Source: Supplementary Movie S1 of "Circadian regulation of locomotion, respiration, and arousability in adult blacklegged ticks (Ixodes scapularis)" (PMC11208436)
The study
The authors follow locomotion, gas exchange and responsiveness to stimuli in adult male and female Ixodes scapularis, wild-caught or lab-reared, across light and dark periods, using long-term video tracking and respirometry.

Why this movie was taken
It is an example for the tests in which lab-reared ticks, quiescent in the daytime (about 4 to 7 h after lights on, 25 °C), were given brief stimuli. The set included a mock stimulus, vibration, a sound sweep, puffs of air at 4, 25 or 37 °C from a hand blower, and a puff of pure CO2. The movie is a close-up colour view of one tick on a pale background, single panel, with no fluorescent marker or stain. The caption gives only the movie number, so which stimulus was used, when it was given, and the sex of the tick are unsure. No clock or scale bar is visible in the two frames seen; frame interval and scale are not stated.

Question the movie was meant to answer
Does a quiescent tick change its posture or position when given a stimulus, and if so, how?

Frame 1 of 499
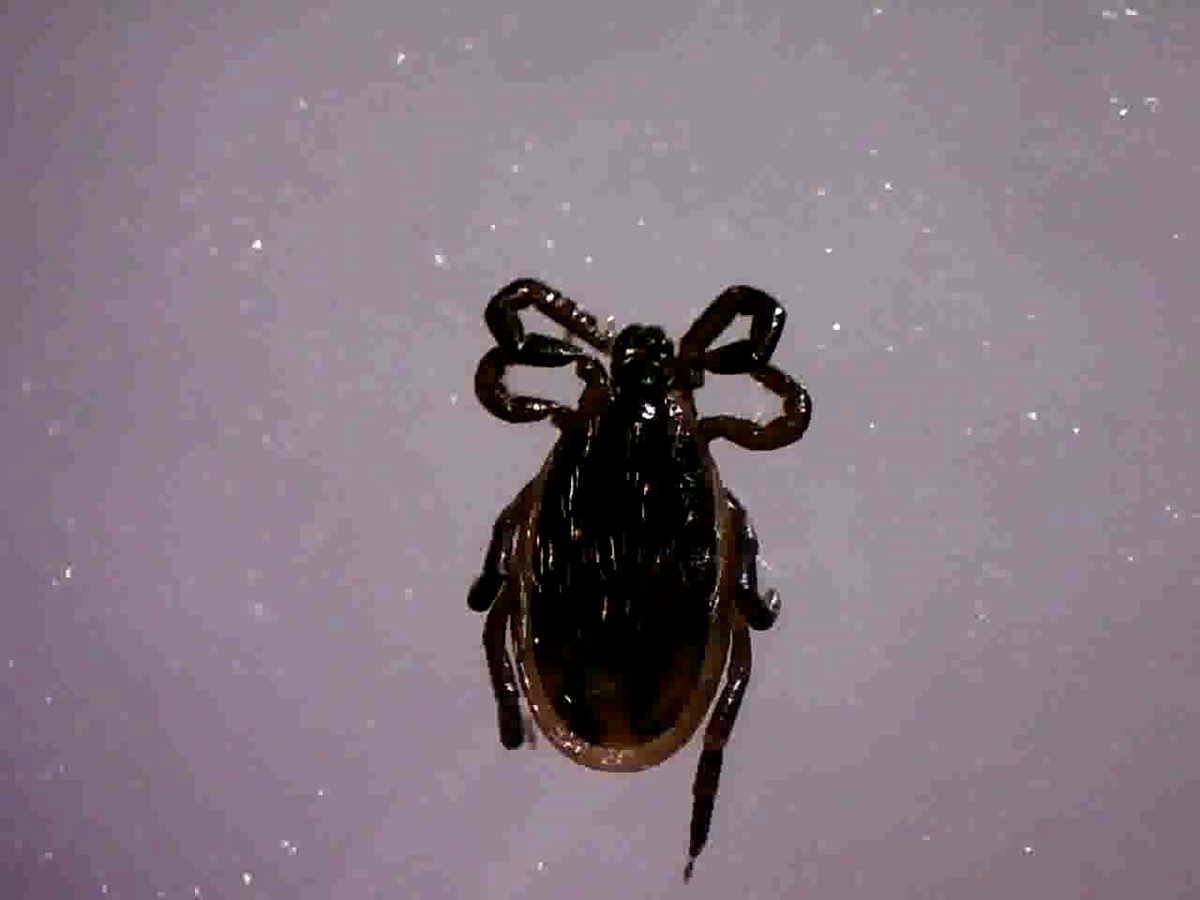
This is an adult blacklegged tick, probably a male, because the dark, rigid scutum covers nearly the whole back and leaves only a paler rim of softer cuticle. The mouthparts and palps project at the front, and four pairs of legs arise from the underside. From other work, the tips of the first legs carry Haller's organs, pits of sensilla that detect host odours, humidity and heat, with CO2 responses also involving the forelegs. Leg hairs and strain sensors can register air movement and vibration. These inputs reach the synganglion, the fused central brain, which drives the leg muscles; muscles flex the joints, while haemolymph pressure helps extend several of them.

Between hosts, a tick can survive for months by saving energy and water, so stillness is an active strategy that a host cue must override. The experiment asks which cues do so.

Here the tick holds a resting posture: both front pairs are sharply folded, with their ends drawn back toward the head rather than raised as in questing, and most hind legs lie against the body. One last leg trails straight behind, so tucking is incomplete. The posture fits quiescence, but one frame cannot prove immobility or show whether a stimulus has begun.

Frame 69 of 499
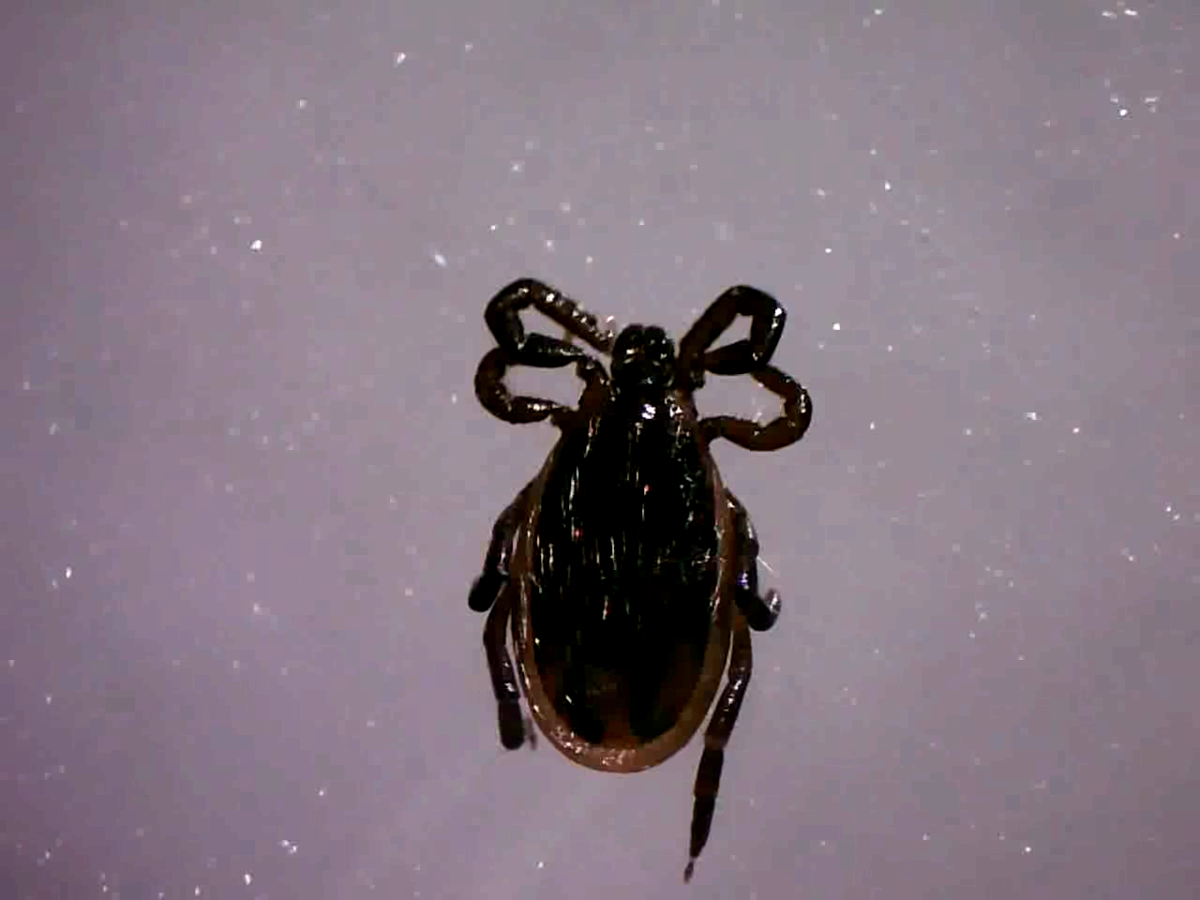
The tick stays quiescent. Both folded front pairs, the tucked hind legs and the trailing last leg keep the same joint angles and positions from frame 1 to frame 69, and the body neither shifts nor turns. This adds the immobility that a single frame could not show. The trailing leg is equally still, so it looks like part of the resting pose rather than a step in progress.

The synganglion is probably sending little patterned drive to the leg muscles. The forelegs make no searching sweeps, so the tick is not actively sampling for host odour with Haller's organs, although their sensilla could still detect a cue passively. The stretch may be a pre-stimulus baseline, or a stimulus may already have failed to rouse the tick; nothing here separates these. Stillness alone also cannot prove that the animal is responsive, which only a later movement would show.

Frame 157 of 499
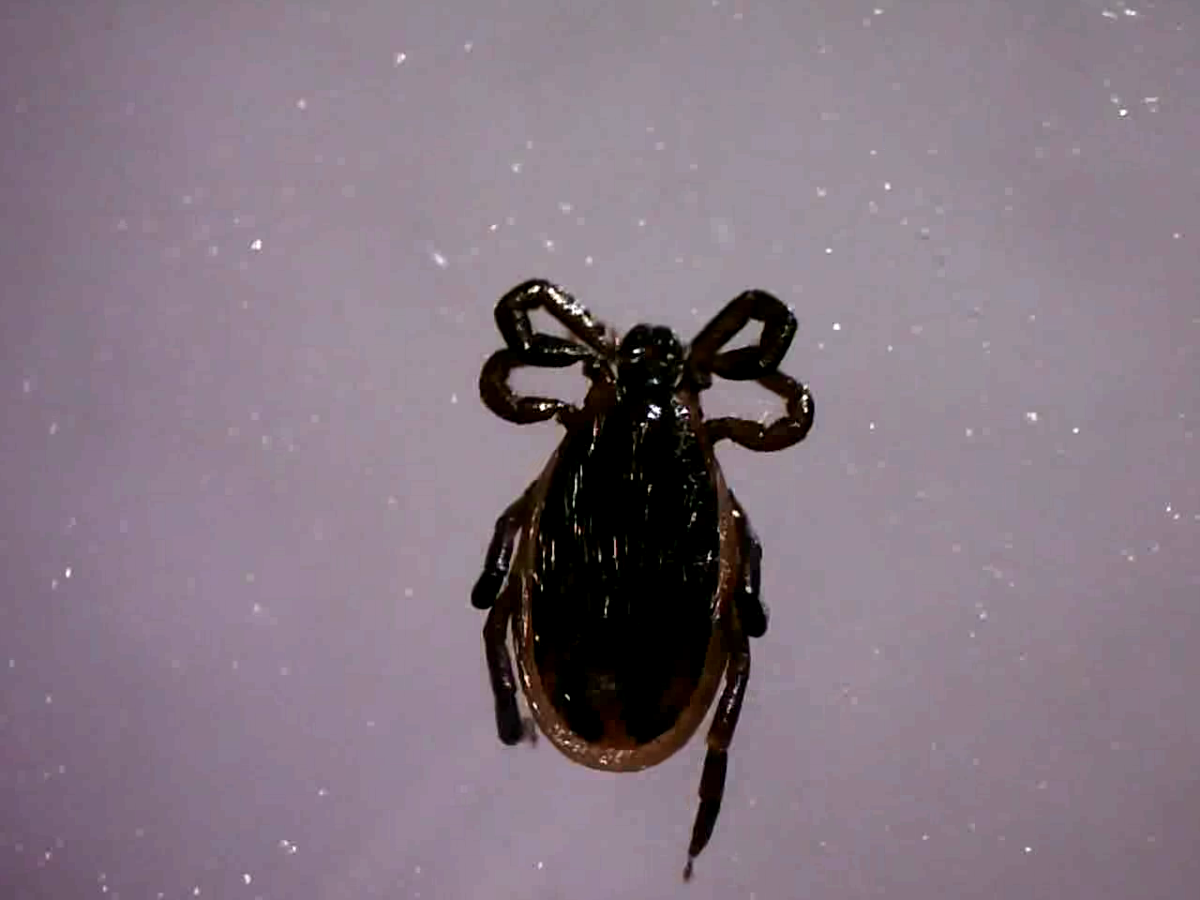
The tick has probably just received a gas puff, and its only possible answer so far is a barely detectable creep of the first legs. From frame 70 a veil greys the whole animal, densest around frame 82 and gone by about frame 92. At its onset the whole scene, background specks included, is briefly displaced, so the tick probably felt a jolt as well as the gas. By about frame 76 the front of the body has swung to the tick's right, a net turn of only about 1 degree; a loose fibre beside the right third leg is gone soon after.

The swing starts with the jolt, the folded front legs hardly change at the joints, and the rear is displaced and then springs back. The turn is therefore probably passive, although a small reflex cannot be excluded. The left hind legs, dragged slightly forward, creep part of the way back by about frame 130. The veil suggests condensation from cold or moist gas, which does not identify the stimulus.

Airflow should have bent the sensory hairs, and CO2, if used, would have reached Haller's organs. The tick nevertheless holds its heading and resting pose; only from about frame 147 do the folded first legs begin to creep. The leg motor circuits may thus be starting to respond after a delay.

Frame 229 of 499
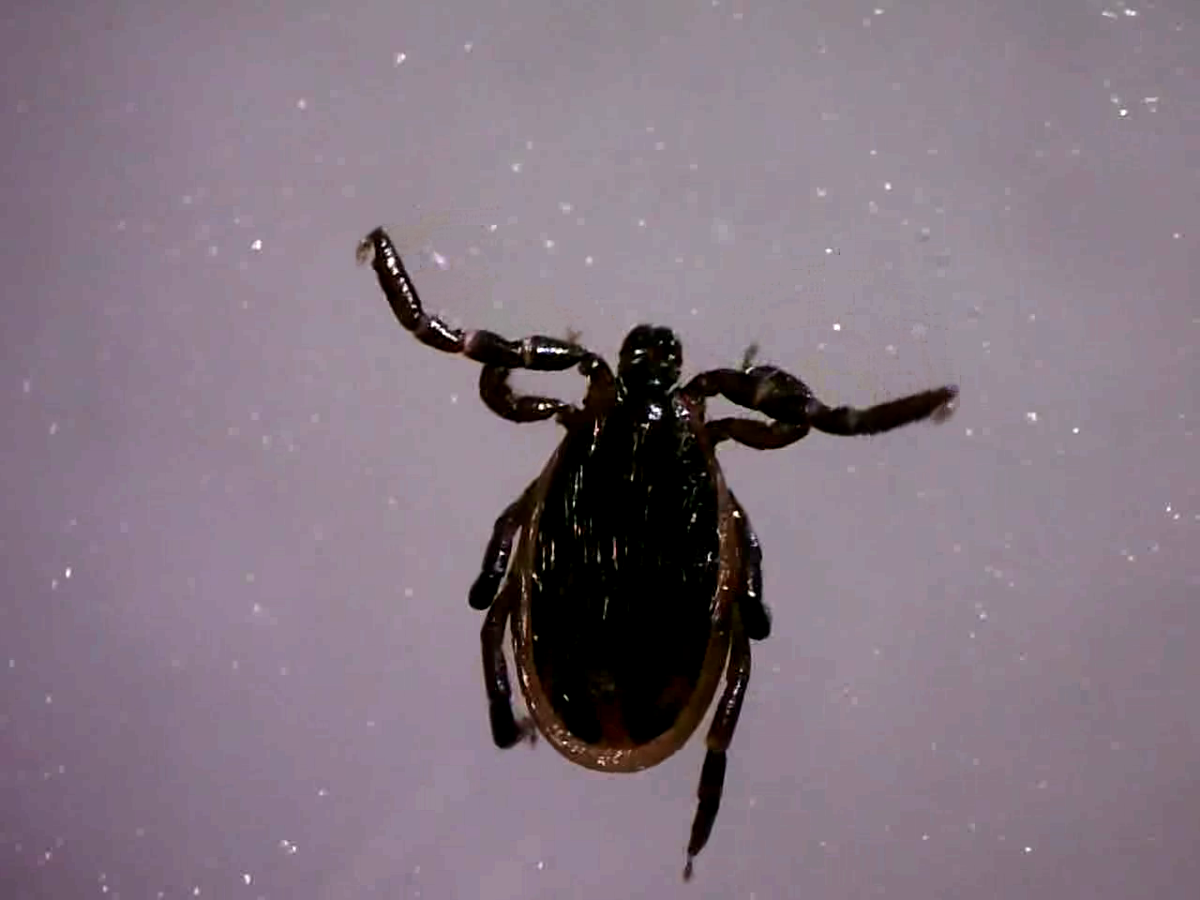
The tick is rousing, starting with its sensory forelegs, so a delayed response now looks more likely than a failed stimulus. The first pair pulls clear of the head by about frame 163, roughly 90 frames after the veil began, swings both tips forward and out by frame 181, and spreads more slowly through frame 229. The right foreleg opens further, almost straight out to the side, while the left stays bent with its tip forward.

The body holds its place, the second pair stays folded, and the hind legs do not step. This is a posture change without walking. Haemolymph pressure probably helps open the joints, but a pressure rise shared by all legs would not by itself select one pair; the synganglion is probably relaxing flexors and driving muscles specifically in the first legs.

Unfolding moves Haller's organs away from the head into open air, a likely step toward host sampling, although no repeated sweeping is visible yet. In the study's other movie, a female opens her first legs about 85 frames after a similar veil. That repeat favours stimulus-triggered arousal, but without an unstimulated control spontaneous arousal cannot be excluded.

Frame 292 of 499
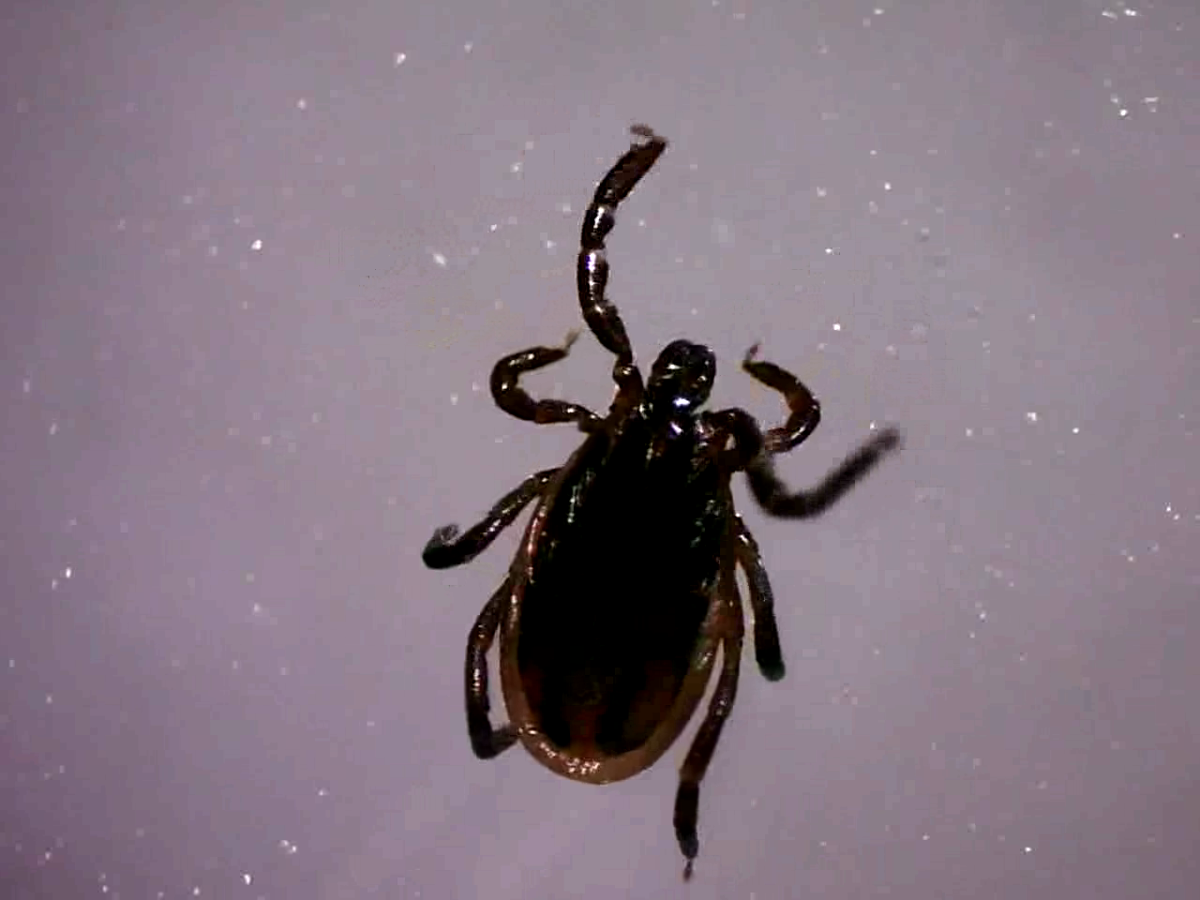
The tick has moved from unfolding its forelegs to sweeping them, and arousal now spreads to the rest of the body. The right foreleg drifts backward until about frame 283, while the left first straightens. From about frame 265 the left swings forward, reaching past the head by frame 292, while the right ends its backward stroke, bends and swings forward again, blurred by speed or lifting. The pair moves out of step, so the synganglion probably drives each leg separately. This carries the two Haller's organs through different air, which fits host sampling, although exploratory stepping could look similar.

From about frame 262 the body turns toward its right, by roughly 10 degrees in all, and the left third leg opens outward. Unlike the earlier passive swing, this turn looks active: the tips of the second pair and the trailing leg stay nearly fixed as the body rotates, suggesting that these legs grip while their muscles twist the body. The tick reorients without yet walking away.

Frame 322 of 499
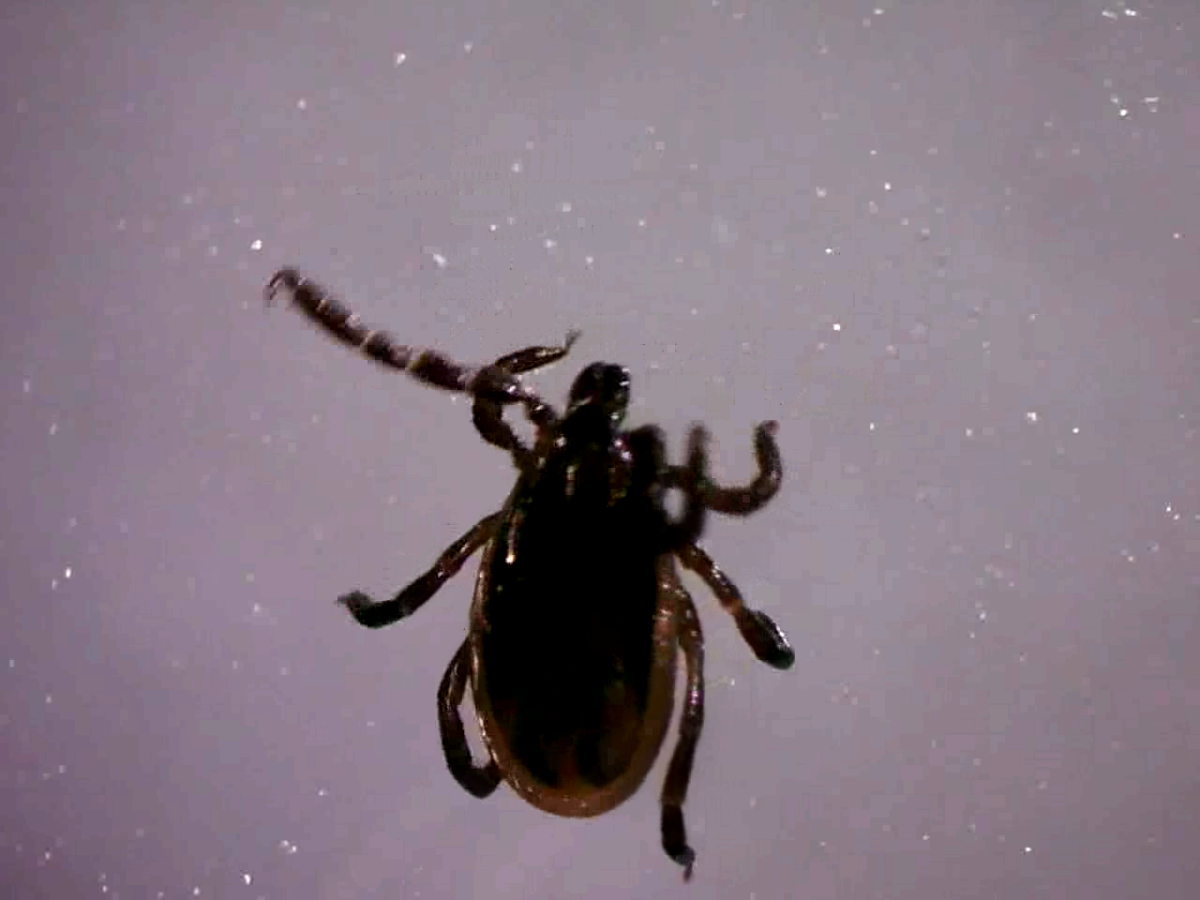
The tick now reverses its turn, swinging from right back to left and drawing its body slightly rearward. It pauses until about frame 297. The left foreleg then begins sweeping outward, and the body follows from about frame 307, turning faster by frame 322. The straight foreleg travels from ahead of the head to well out on the left, carrying its Haller's organ through a wide arc.

The left second leg and the trailing right leg keep their tips in place, so they probably anchor the body while their muscles pull it round. The right second leg gives up its hold after about frame 312, and the left third reaches outward, so more legs are being recruited, though no regular gait is visible. The right foreleg bends inward and stays blurred even when moving slowly, which favours lifting over speed in the earlier note.

Left-right scanning fits a search for a cue's direction. Recoil from the stimulus, or simple preparation to walk, remains possible.

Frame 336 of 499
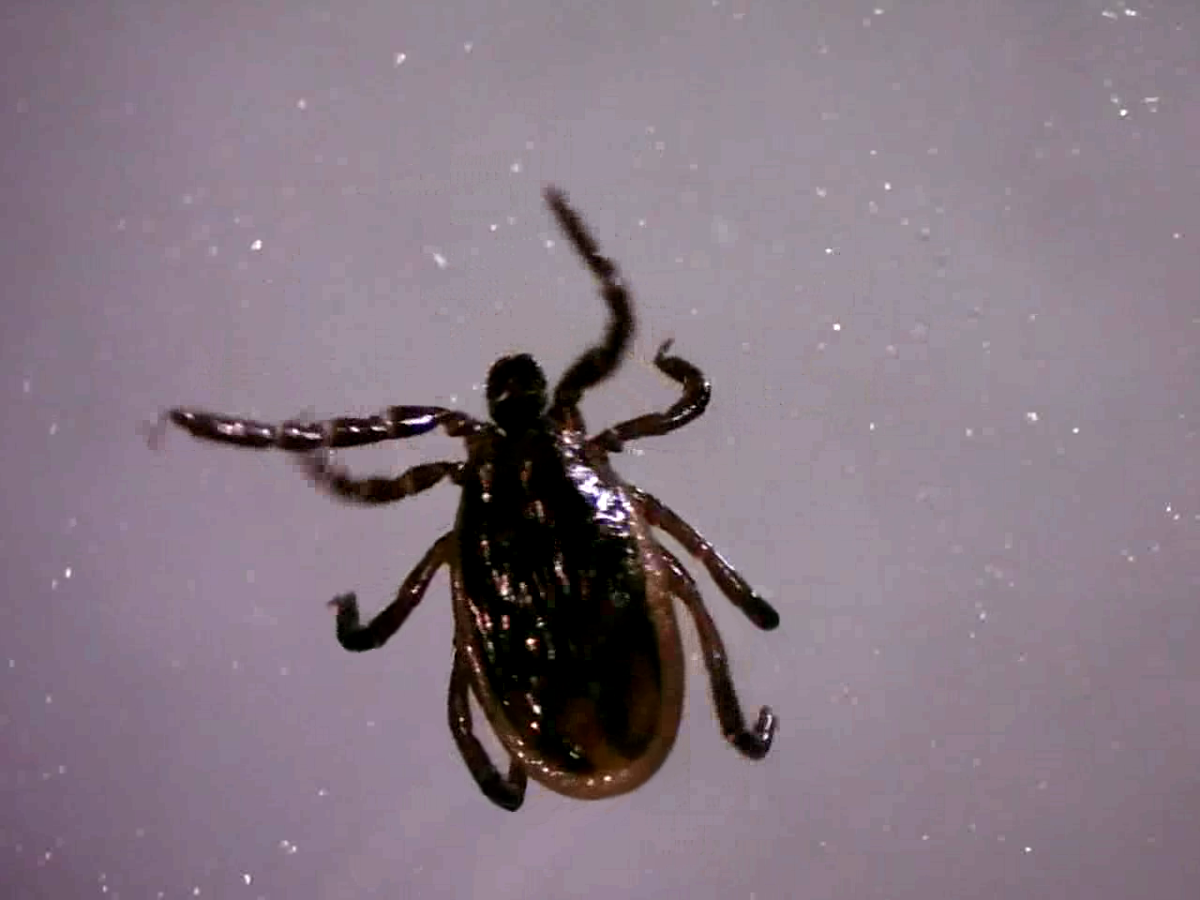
The tick turns further to its left and now steps to support the turn, replacing its anchors one after another. The lifted right front legs swing forward between frames 322 and 329. The second then sharpens into a bent, apparently planted pose by about frame 330 while the foreleg keeps reaching past the head, still blurred and probably raised. Only after that do the two former anchors let go. From about frame 331 the left second leg, left stretched across the front as the body rotated, swings outward; from about frame 333 the trailing right hind leg lifts and resets farther to the side by frame 336. The left third leg keeps its tip in place throughout.

New support before release suggests that load and joint-angle feedback to the synganglion times each step, as in other arthropods. The trailing leg has finally abandoned its resting pose, so the hind leg circuits are active too. Both forelegs remain spread and could sample odour, but no regular gait or clear forward travel is visible yet.

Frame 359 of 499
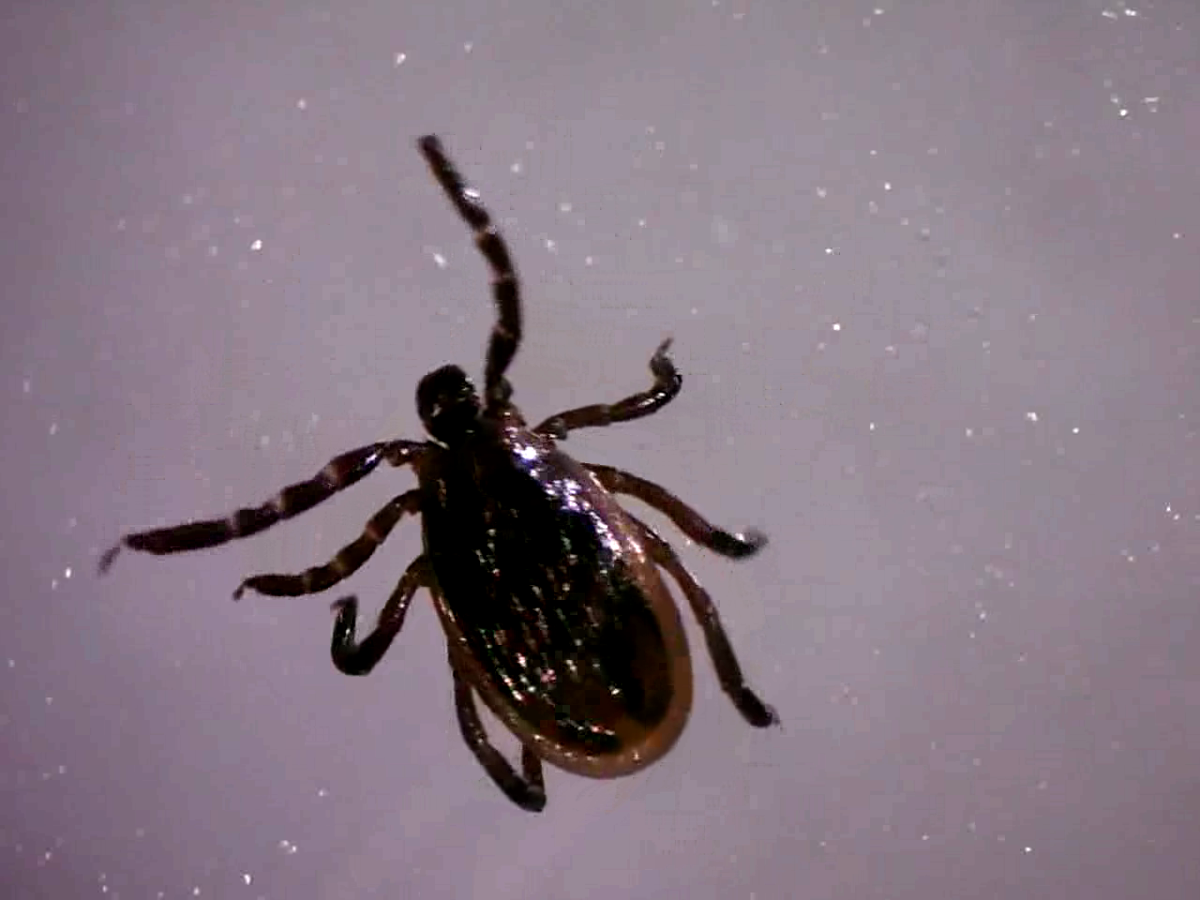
The tick keeps pivoting to its left, now with its forelegs fully spread. It turns quickly until about frame 340, slows through frame 355, then speeds up again as the right third leg begins stepping forward. The mouthparts swing left while the rear shifts slightly the other way, so this is mostly rotation in place.

The right second leg, with its tip planted, straightens and probably pushes the front across. The left third leg also keeps its tip fixed but folds more tightly, probably pulling. The synganglion thus appears to drive extension and flexion on opposite sides at once; flexor muscles can pull directly, while extension may be aided by haemolymph pressure. The left second leg's tip moves steadily backward, so it has not become a firm new anchor.

The right foreleg straightens far ahead and comes into focus, probably lowering. With the left foreleg stretched sideways, Haller's organs are widely separated, which could help locate a cue, although the right foreleg may simply be reaching for a foothold.

